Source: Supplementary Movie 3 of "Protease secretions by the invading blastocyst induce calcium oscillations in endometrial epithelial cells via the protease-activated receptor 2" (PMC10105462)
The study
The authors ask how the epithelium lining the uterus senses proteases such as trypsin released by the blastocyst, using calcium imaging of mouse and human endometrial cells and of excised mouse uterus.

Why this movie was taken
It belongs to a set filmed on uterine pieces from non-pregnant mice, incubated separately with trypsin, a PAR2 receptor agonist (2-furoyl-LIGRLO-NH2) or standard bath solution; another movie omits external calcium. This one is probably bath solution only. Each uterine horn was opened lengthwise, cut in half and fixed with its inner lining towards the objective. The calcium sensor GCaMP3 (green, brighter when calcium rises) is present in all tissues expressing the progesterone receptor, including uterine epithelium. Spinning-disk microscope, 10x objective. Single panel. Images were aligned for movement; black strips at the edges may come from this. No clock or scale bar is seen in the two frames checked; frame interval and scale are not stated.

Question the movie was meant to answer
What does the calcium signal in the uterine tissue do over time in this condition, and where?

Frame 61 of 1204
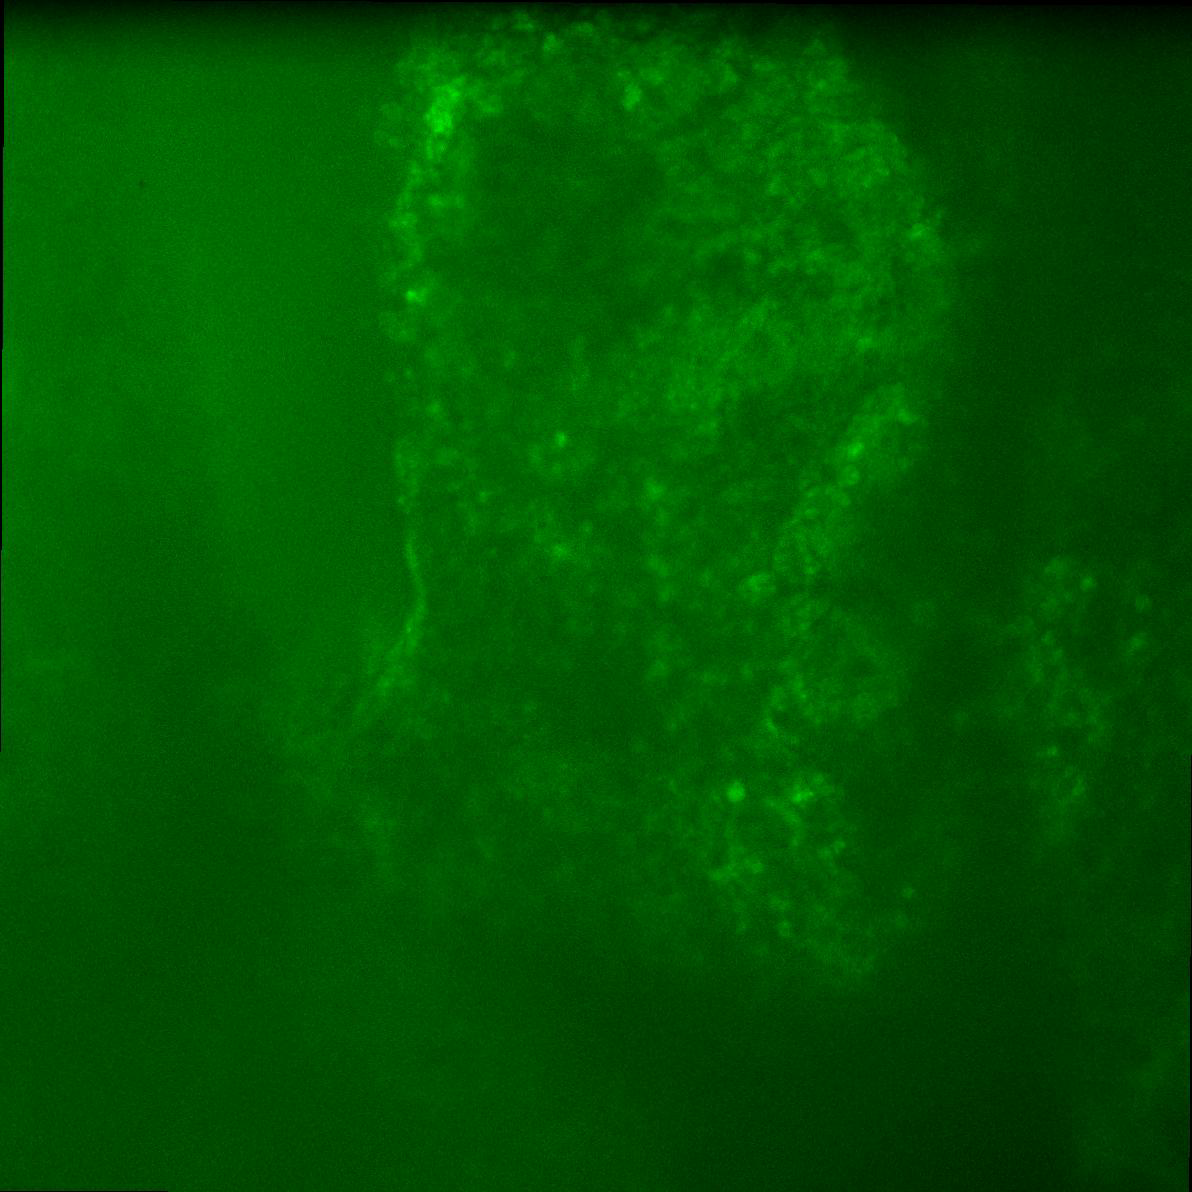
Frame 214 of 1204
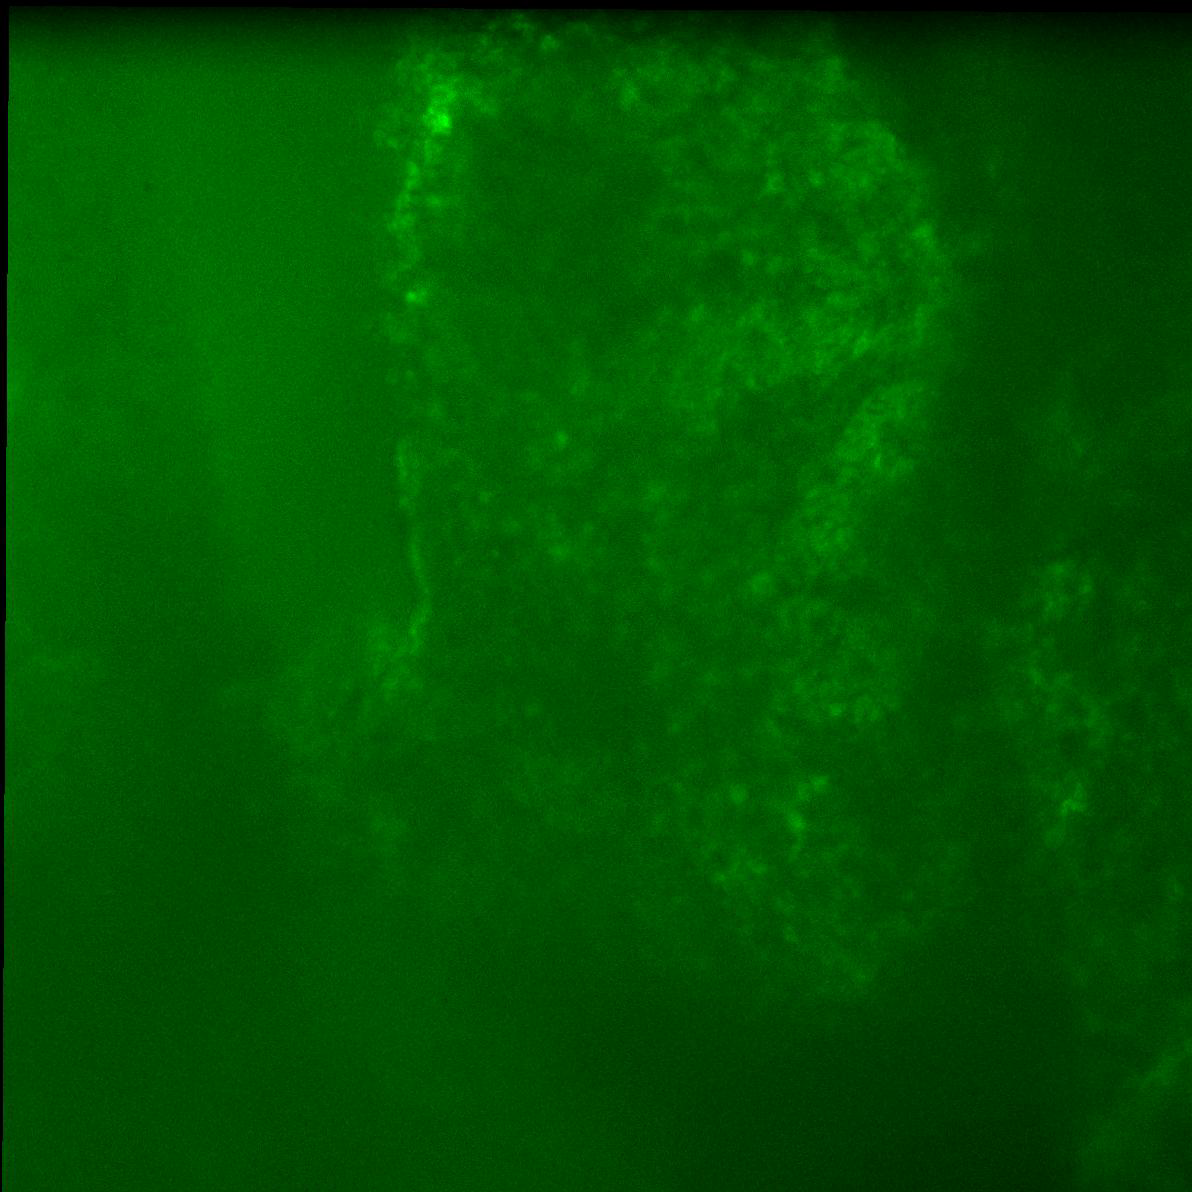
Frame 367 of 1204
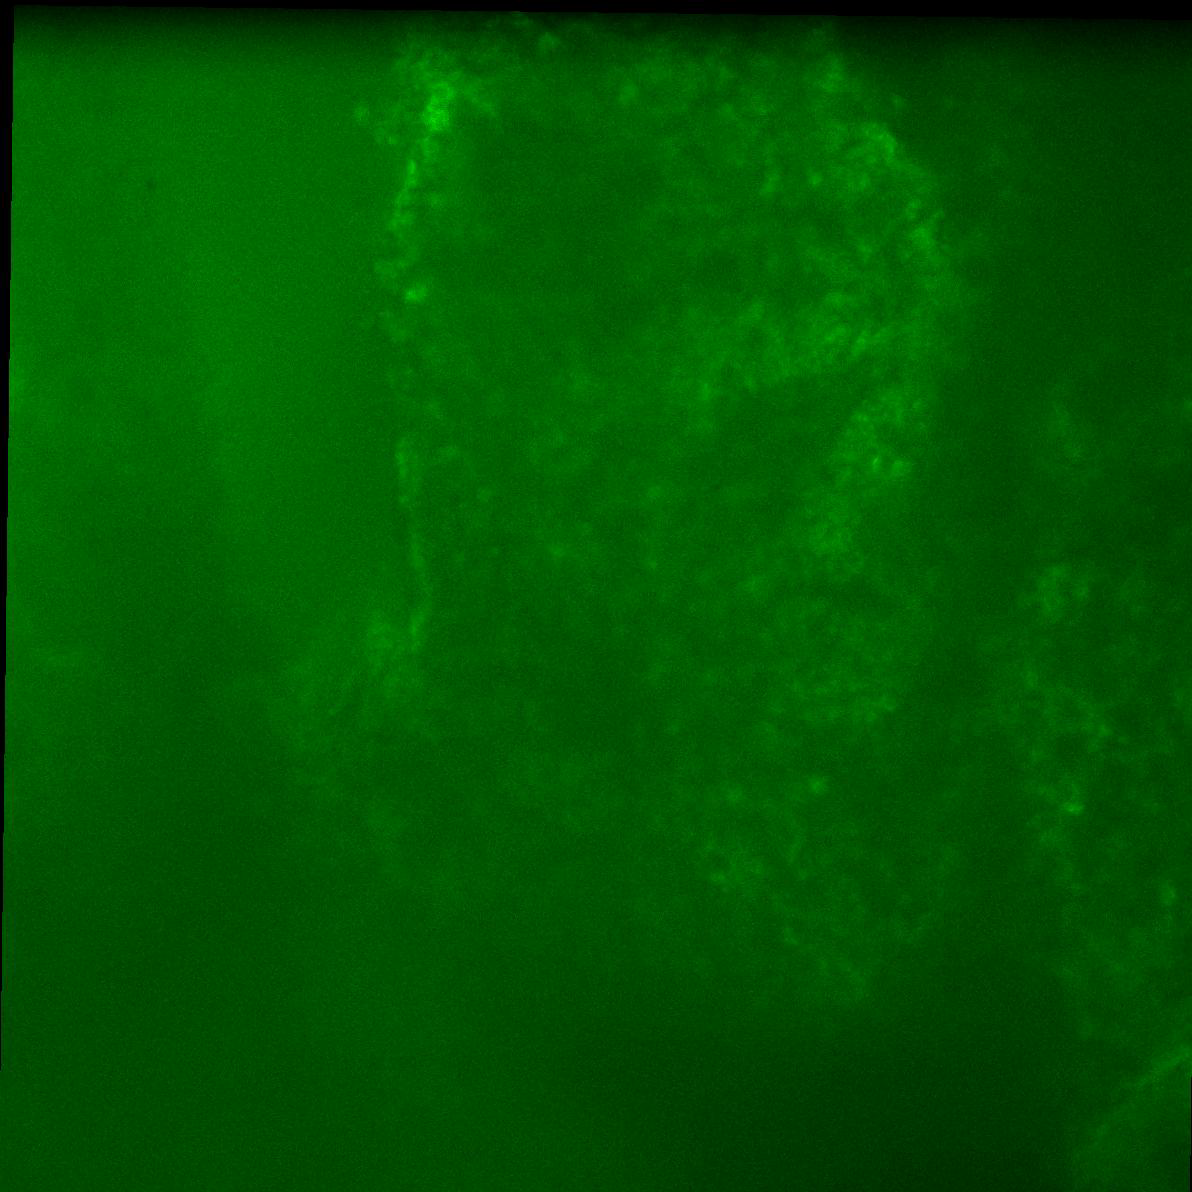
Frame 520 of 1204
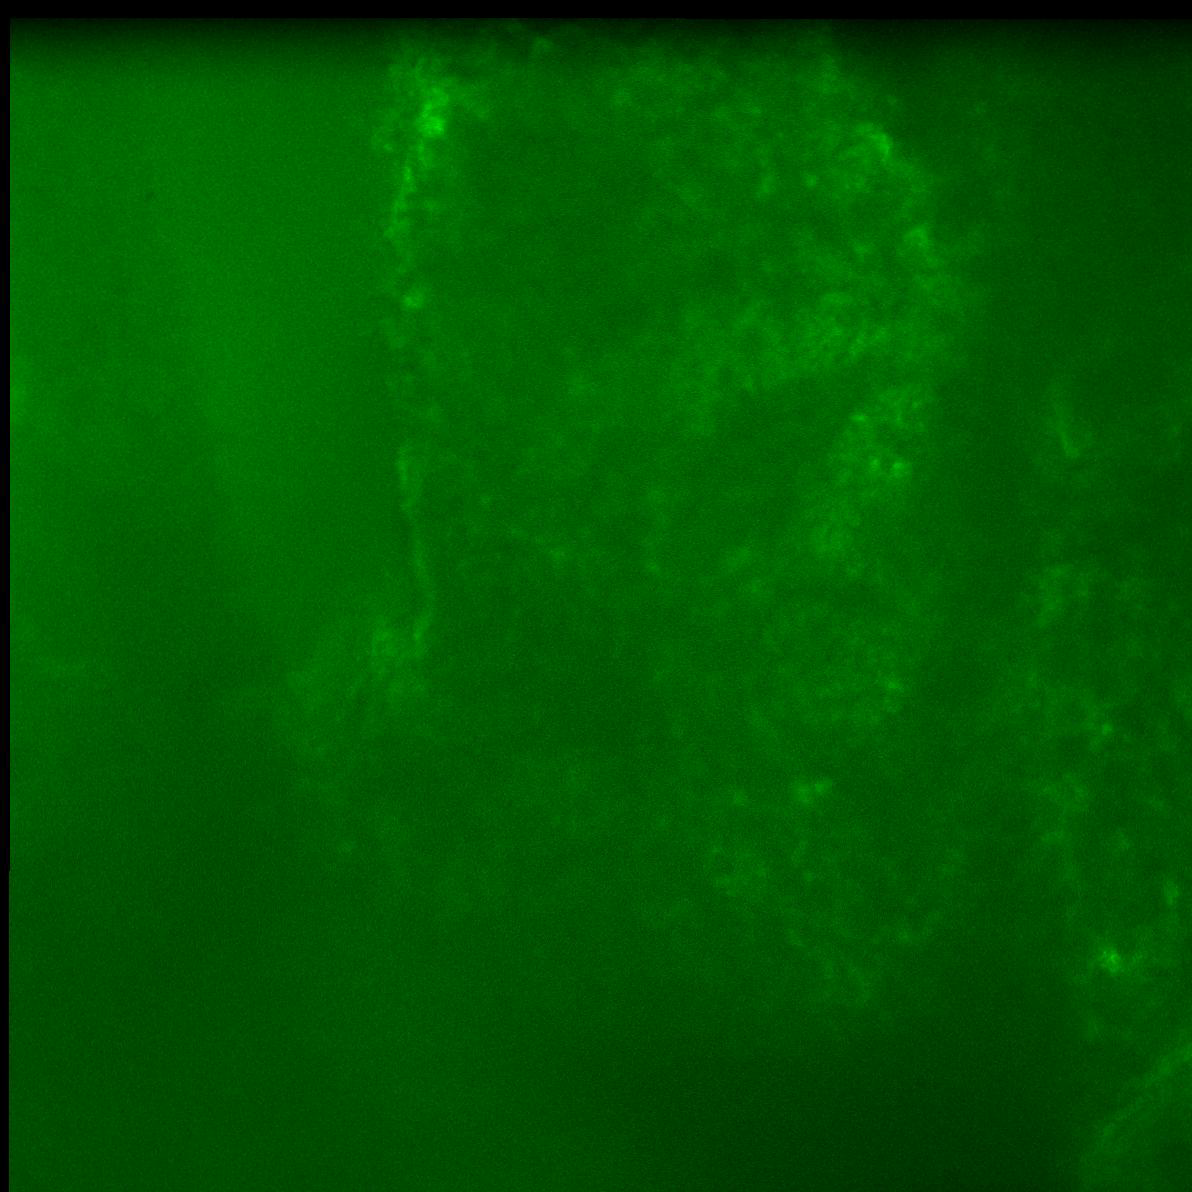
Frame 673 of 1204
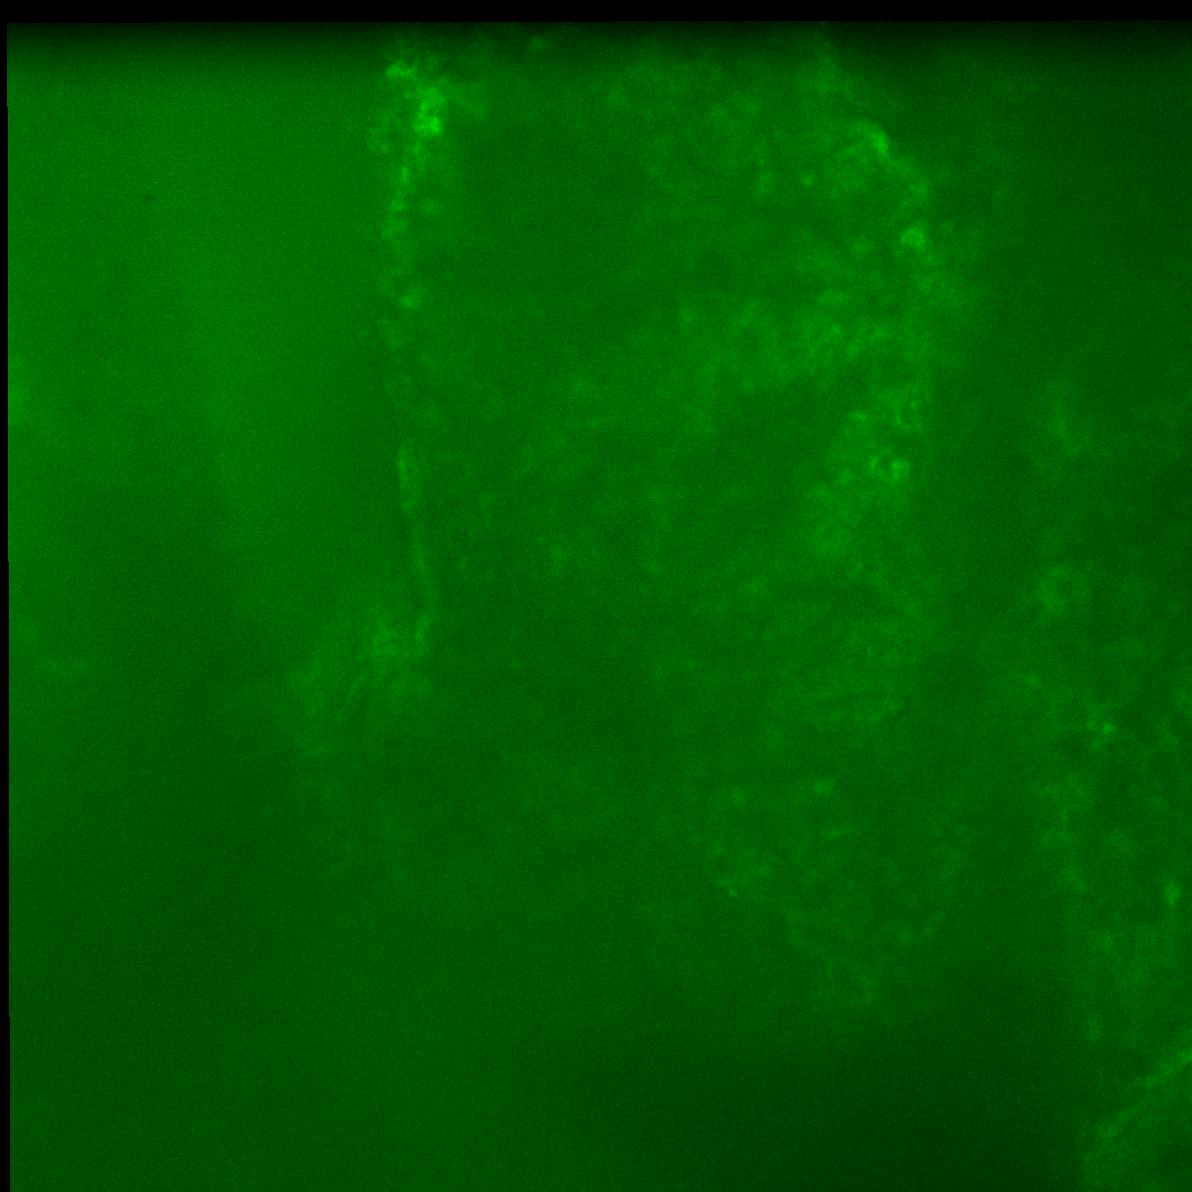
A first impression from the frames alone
Two regular oscillators in one patch may drift in opposite directions. The noted peaks of the lower group (about 25, 199, 364, 502, 655, 775, 913, 1035, 1180) give intervals of about 174, 165, 138, 153, 120, 138, 122 and 145 frames. The first four average about 158 and the last four about 131, so the rhythm speeds up while overall firing in the tissue has fallen. The outer-edge cell (about 252, 412, 577, 745, 919) gives about 160, 165, 168 and 174, a slight slowing. Warming, bath change or uneven frame timing should shift both the same way, so opposite drifts point to cell-intrinsic timing, such as store refilling or IP3 supply (inference). Few cycles and approximate peak times make the trend tentative; the regularity is much firmer.

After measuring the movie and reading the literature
Opposite rhythm drifts in uterus cells not established
Two cells in a piece of mouse uterus, probably unstimulated, really do flash with calcium at their own fairly steady rhythms, but over their whole records they do not drift in significantly different directions, and 24 regular cells in the same movie show no more spread of drifts than chance.

Opposite drifts are not established, and the tests that could show a cause (timed frames, temperature or calcium steps, store drugs) cannot be run on this movie.

The flashes themselves are real. The lower spot flashes nine times at the stated frames, from one footprint in 9 of 9 cases, while close neighbours flash at other times. The edge cell's five listed flashes are also right, but two more were missed, near frames 46 and 1106. Both come from the cell itself and not from its neighbour.

With those two, the edge cell's intervals are 208, 158, 162, 169, 174 and 189 frames, without overall trend (p 0.85). The lower cell's are 172, 167, 138, 153, 120, 137, 122 and 147, a suggestive shortening (p 0.075) that lies in the first two intervals. The whole-record contrast is not significant (p 0.27).

The evidence for the reader should be stated too. Without its first interval, the edge cell slows at every step (p 0.015), also when the last flash is removed (p 0.042), and the pair then differ (p 0.023). But this is 1 of 13 eligible cells, and shuffling gives at least one such cell 5.7 % of the time. A regular cell about 38 pixels away is steady.

Among the 24 regular sites, drifts differ no more than shuffled intervals would (p 0.38). The test would usually catch a spread of 30 % per 1000 frames but not 10 %.

Those 24 sites tend to shorten their intervals: 20 of 24, about -17 % per 1000 frames, in 8 of 10 spatial blocks. This does not hold for the tissue. The other 106 of 130 sites lengthen (+22 %), perhaps because faint late flashes are missed, and 7 of 7 regular sites in two other movies lengthen. So neither a general speeding-up nor a global cause is claimed.

The source paper reports spontaneous oscillations in bath solution and suggests handling as the cause. Its one figure of this experiment, Supplementary Fig. 6, could not be opened; the caption covers only stimulated tissue. Slow interval trends and cell variability are known in IP3-driven spiking, nearest in PMC10754692 and PMC12373179. Independent pacing is known in fly gut.

What remains is ordinary: some cells keep separate, fairly regular calcium rhythms. Nothing seen bears on store refilling or IP3.

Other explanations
1. True cell-specific drift, about 18 %. For: the edge cell's late slowing survives removing the first, or first and last, flashes (p 0.009, 0.042); lengthening intervals are a known behaviour. Against: 1 cell of 13 eligible; no excess spread in 24; adjacent cell steady.
2. A global clock or temperature change explaining the regular cells' shortening: cannot tell. For: 20 of 24 negative, in 8 of 10 blocks; flash width 1.06 to 0.99, not monotonic (1.06, 1.02, 0.94, 0.99). Against: 106 less regular sites lengthen (+22.2), although faint late flashes missed by the detector would also produce this. No clock or temperature log exists.
3. Selection: choosing CV<0.25 may favour the shortening; it fades to 39 of 66 negative (p 0.175) at CV<0.4. Cannot exclude.
4. Several cells alternating at the lower site, under 3 %: one footprint in 9 of 9 flashes.
5. Cross-talk making the edge cell's two extra flashes, under 3 %: own footprint both times.
6. Motion or focus making the flashes, under 2 %. The falling amplitude may still be focus or bleaching.

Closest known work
Nearest: PMC10754692 (passages opened). Same: IP3-driven intervals that gradually lengthen and amplitudes that fall, as in the edge cell's later part. Differs: stimulated HEK cells and a model.
PMC12373179 (passages opened): slow interval trends within spike trains and large cell variability are expected; HEK cells.
PMC9450890 (passages opened): different cell types of fly gut paced independently ex vivo; not uterus.
PMC8381647 (passages opened): variable trypsin oscillations and occasional irregular spontaneous activity in primary human uterine epithelium; cultured cells.
PMC10105462: the source.
Left as new: nothing established; only interval measurements for cells the source did not analyse.

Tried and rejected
Tests that came out against the finding: whole-record contrast (p 0.27), excess spread of drifts (p 0.38 and 0.54), slowing in the adjacent cell (none). Tests against my own earlier reading of a tissue-wide speeding-up: 106 less regular sites lengthen (+22.2) and all 130 pool to +15.8; rank trend in 130 is nil; 7 of 7 regular sites in other movies lengthen. That reading is withdrawn and kept only for the regular subset. Rejected: alternating sources and cross-talk, splices. Inconclusive: flash width as a clock test. Could not be run: drugs, calcium or temperature steps, a timed record, view of Supplementary Fig. 6. A check failed on print format and was redone as a check.

